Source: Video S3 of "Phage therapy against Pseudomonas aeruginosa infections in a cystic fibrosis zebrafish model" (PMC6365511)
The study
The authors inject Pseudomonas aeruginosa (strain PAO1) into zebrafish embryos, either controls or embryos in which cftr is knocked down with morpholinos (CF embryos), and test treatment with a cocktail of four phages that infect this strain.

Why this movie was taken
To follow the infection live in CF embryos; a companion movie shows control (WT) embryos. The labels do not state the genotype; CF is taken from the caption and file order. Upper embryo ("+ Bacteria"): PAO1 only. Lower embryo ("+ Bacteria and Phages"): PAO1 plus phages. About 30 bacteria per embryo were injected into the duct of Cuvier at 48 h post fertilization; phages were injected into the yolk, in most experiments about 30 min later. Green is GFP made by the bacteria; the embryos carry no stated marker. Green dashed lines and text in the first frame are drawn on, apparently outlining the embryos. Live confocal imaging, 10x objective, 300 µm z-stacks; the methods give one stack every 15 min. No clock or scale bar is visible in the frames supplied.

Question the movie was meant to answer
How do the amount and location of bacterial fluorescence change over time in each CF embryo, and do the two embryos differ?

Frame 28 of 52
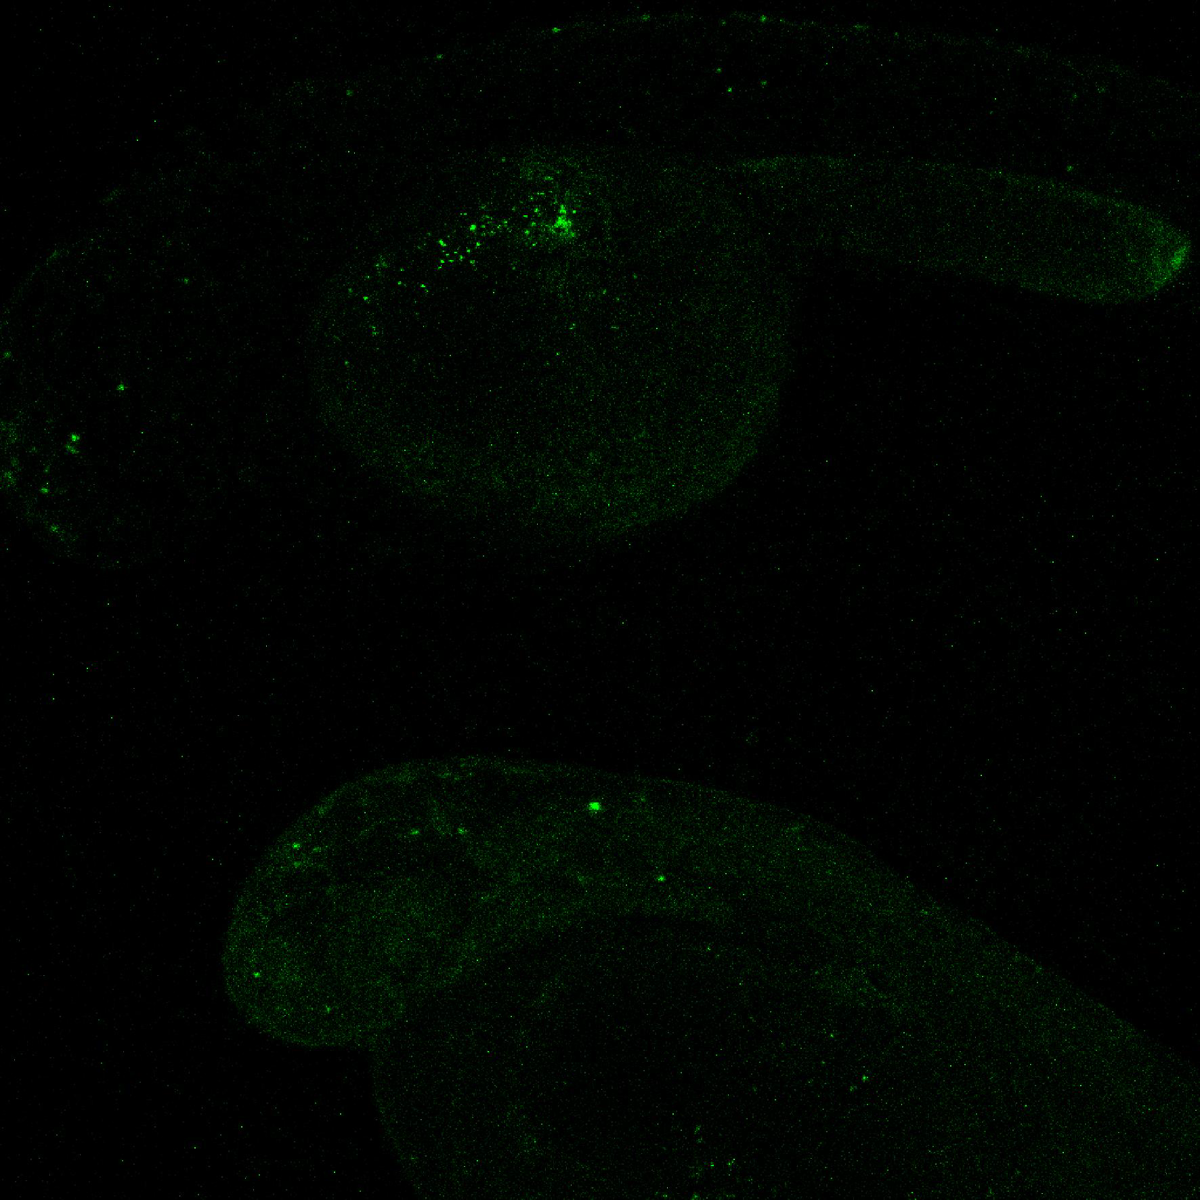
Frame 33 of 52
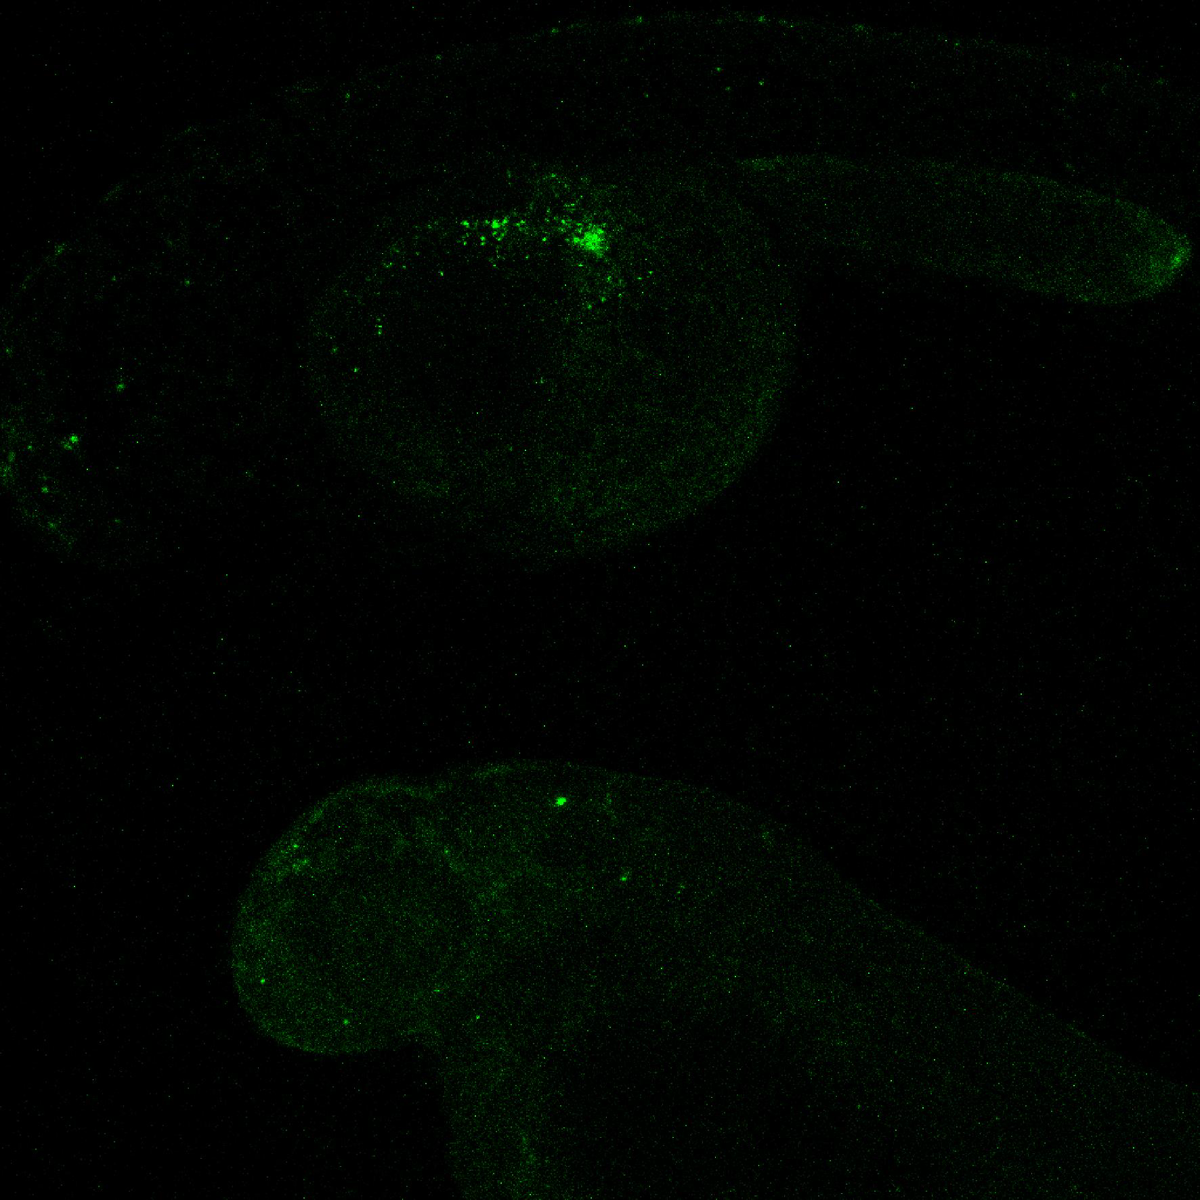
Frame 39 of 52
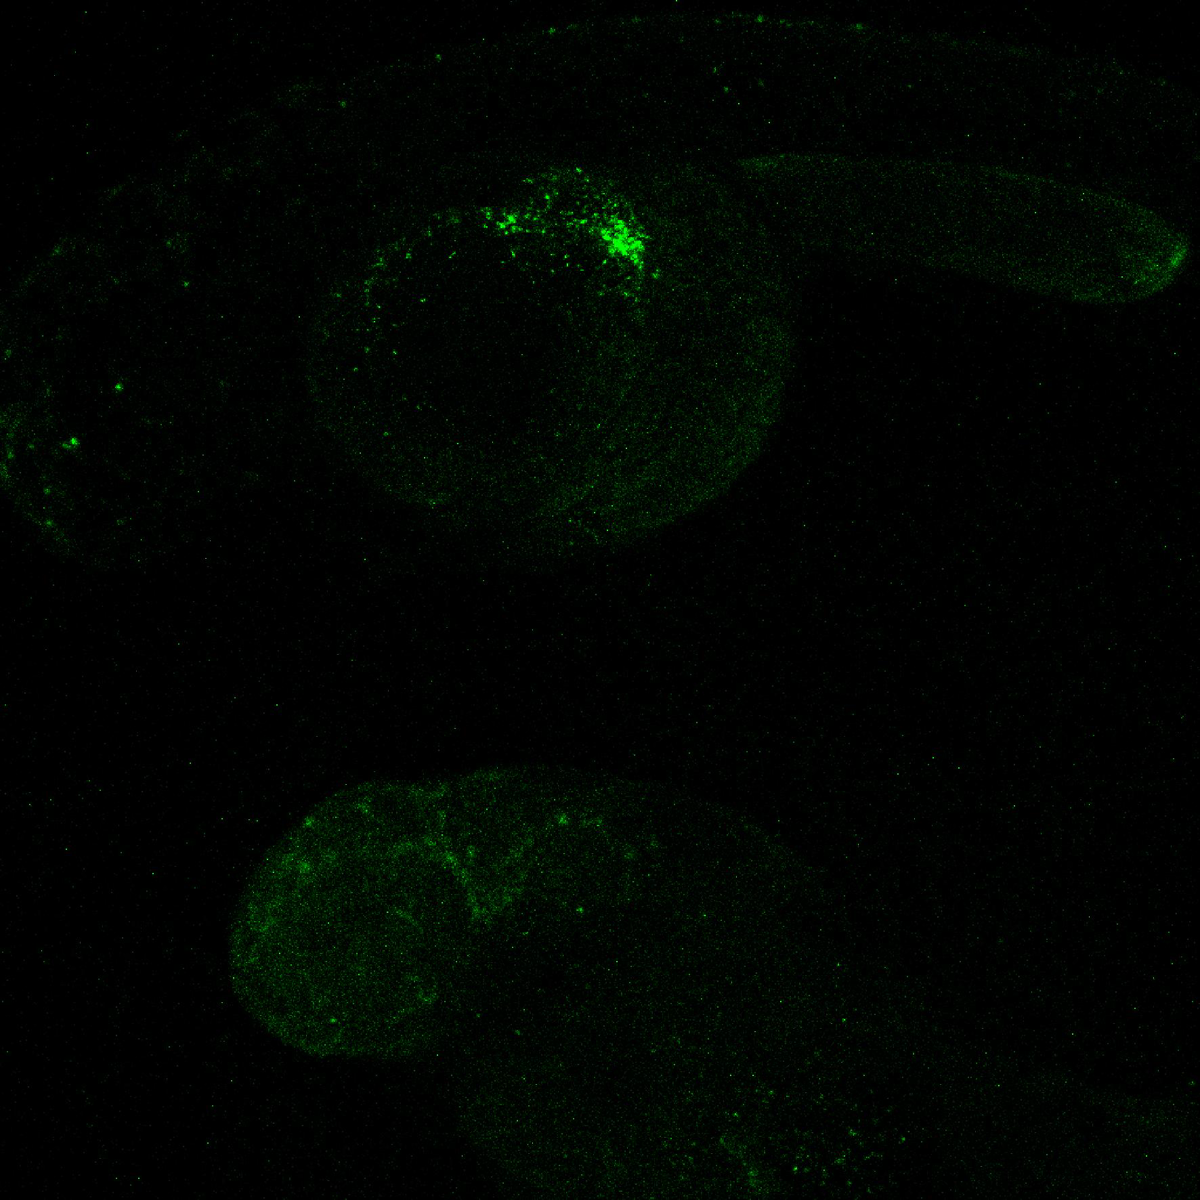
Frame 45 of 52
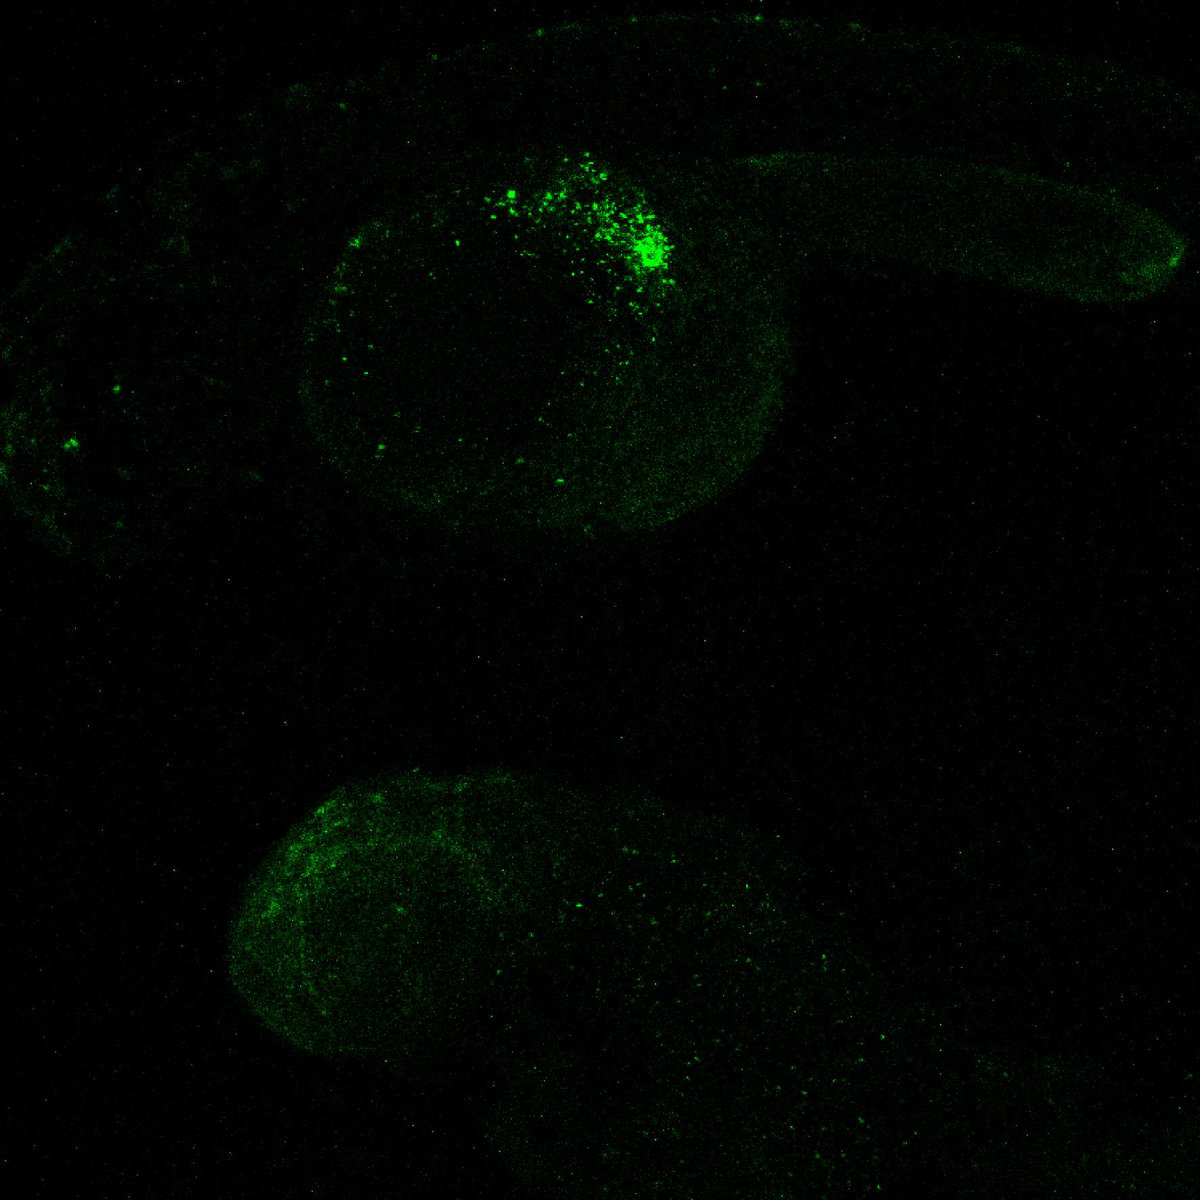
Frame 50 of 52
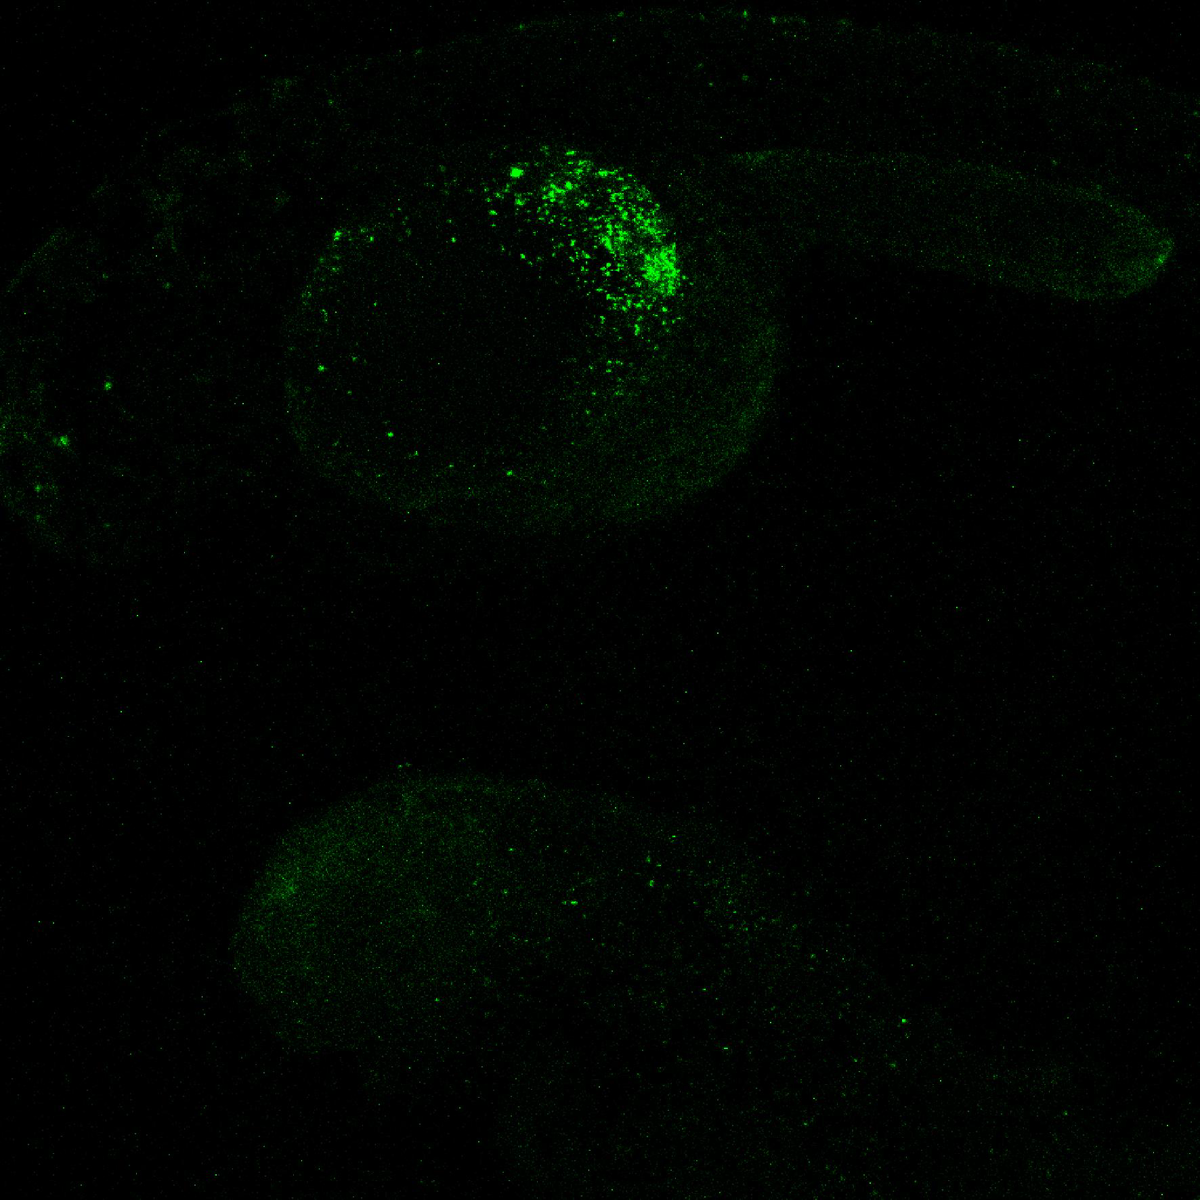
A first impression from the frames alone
Persistent signal takes the form of many separate specks, never a mass. Frames: faint specks appear over the yolk by frames 24–31, vanish around frame 33, return by 34–37, exceed sixty near frame 42 and fall to about thirty without ever condensing, unlike the other embryo. They are far denser than noise outside the animal and increase while tissue haze is falling. Knowledge: phages were put in the yolk. Inference: phages may prevent aggregates while leaving single cells or resistant survivors; alternatively the specks are circulating or phagocytosed bacteria, or the smaller burden simply has not reached clumping density. It is notable that survivors are seen over the very compartment that received phages.

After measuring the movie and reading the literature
Scattered bacterial specks in a deforming phage-treated embryo
In the one phage-treated cystic-fibrosis-model embryo filmed, faint bacterial specks increase without building the bright mass seen in its single untreated neighbour, but most of the increase follows an abrupt loss of the embryo's trunk from view, so the movie cannot show that phages kept the bacteria apart.

First, what the movie cannot do: it has one treated and one untreated CF embryo, no low-dose embryo without phage, no uninfected phage-injected embryo, no brightfield and no macrophage marker. Whether phage caused the scattered pattern is untested.

The specks are real. In 1 of 1 treated CF embryo, bright puncta rise from 12-29 per frame to 68 at frame 42 and fall to about 30. Clean areas outside the animals stay nearly empty (0-0.015 per 10^4 px against 1.16 inside). About half are re-found one frame later, against 9% by chance, although early fixed spots behave similarly. Bacterial GFP is the natural reading, but brightness alone does not prove it.

They stay scattered, with limits. Against untreated specks thinned to the same number they are more widely spaced in 6 of 11 late frames and less crowded in 6 of 11; three frames show neither. The untreated embryo at similar counts was much tighter (10-15 px against 25-47). Low number alone is therefore a poor explanation, but the untreated embryo was clustered from its first few specks, so a local seeding site could explain the difference. A faint patch also reaches the frame edge at 35-42, and part of the treated yolk is out of view.

The first reader missed the state of the animal. At frames 32-33 it deforms abruptly, which explains the 'vanishing'. Its head stays in place while the dorsal trunk edge drops by about 130 px by frame 40, and trunk haze fades far more than in its neighbour. It is collapsing or tilting. Head haze holding up to frame 42 argues against simple early death; the yolk specks rising before frame 32 argue against deformation as the whole cause. Specks then appear dorsally at 41-42, so they are not held in the phage-injected yolk.

For the paper's reading: its caption attributes falling fluorescence to phage action. In this region the fall is almost all haze; the speck part rises to frame 42 and declines only after 48. Fig 3d shows the specks and shortened outline without comment. Plated burden and lethality are independent and not challenged.

The pattern repeats in 0 of 1 other treated embryo (WT). Prevention of PAO1 aggregates by early phage is known in vitro (PMC5380840), and fewer cords after phage is known in CFTR-depleted zebrafish. What is left is one scattered residual signal of unknown cause; phage anti-aggregation gets about 10%.

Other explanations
(1) Phages specifically prevent aggregation (10%). For: more dispersed than the untreated embryo at equal number in 6 of 11 frames on each measure; in vitro precedent (PMC5380840). Against: 1 embryo per arm; not separated by either measure in 3 of 11 frames; the untreated embryo was clustered from 6-19 specks, so a local seeding site could set the difference; the WT embryo does not repeat it; a faint patch at the frame edge. Needed and missing: a low-dose, no-phage embryo.
(2) Too few bacteria to clump (15%). For: low burden. Against: untreated specks are clustered at 19-35 specks. Not excluded, since site and local density differ.
(3) Bacteria in phagocytes or blood (10%). For: Fig 1b shows macrophage uptake; only about half of specks stay within 5 px. Against: threshold flicker also loses specks, and the untreated embryo also loses about a third (64% re-found, chance 34%). No marker here; not testable.
(4) Phage-resistant survivors as main cause (under 5%). Resistant mutants arise readily in culture but most tested were attenuated in embryos. No isolates; not testable.
(5) Noise or compression: excluded for the bulk. Unmasking or reorientation may contribute and is not excluded.

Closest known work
Nearest: PMC5380840 (passages opened). PAO1 in synthetic sputum: phage added together with bacteria kills them and prevents aggregates; added later, aggregates survive and dispersed migrants are killed. Same: PAO1, early phage, no aggregates. Differs: in vitro, and what survives there is aggregated, opposite to this movie. Left as new: only a scattered residual signal in one live embryo, cause untested.
PMC8461822 (passages opened): CFTR-depleted zebrafish, M. abscessus; phage Muddy halves the share of embryos with cords and needs macrophages. Different bacterium, days-long course.
PMC10714927 (passages opened): CK4 cocktail; resistant mutants in culture, most tested ones attenuated in embryos; no imaging of scattered survivors in passages read.
PMC9520727 (passages opened): phage cocktail plus liposomes; burden by pixel count and CFU.
PMC11825101 (passages opened): persistent P. aeruginosa in zebrafish macrophages, single cells to clusters; antibiotics.
PMC3386622 (passages opened): theory that clonal groups are more vulnerable to phages than single cells.

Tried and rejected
Noise (rejected for the bulk). Clearance at frame 33 (replaced by an abrupt deformation). Whole-embryo lateral drift (rejected: head stays put to frame 48). Yolk-only location (holds to about 40, fails from 41-42). Burden-only (weakened, not excluded). In the first version I said frames 45 and 48 both agreed on dispersion; frame 45 passes only on crowding, and the full tally is 6 of 11 on each measure. Missing and not possible from these files: uninfected phage-injected embryo, low-dose no-phage embryo, brightfield, macrophage marker, plated survivors.

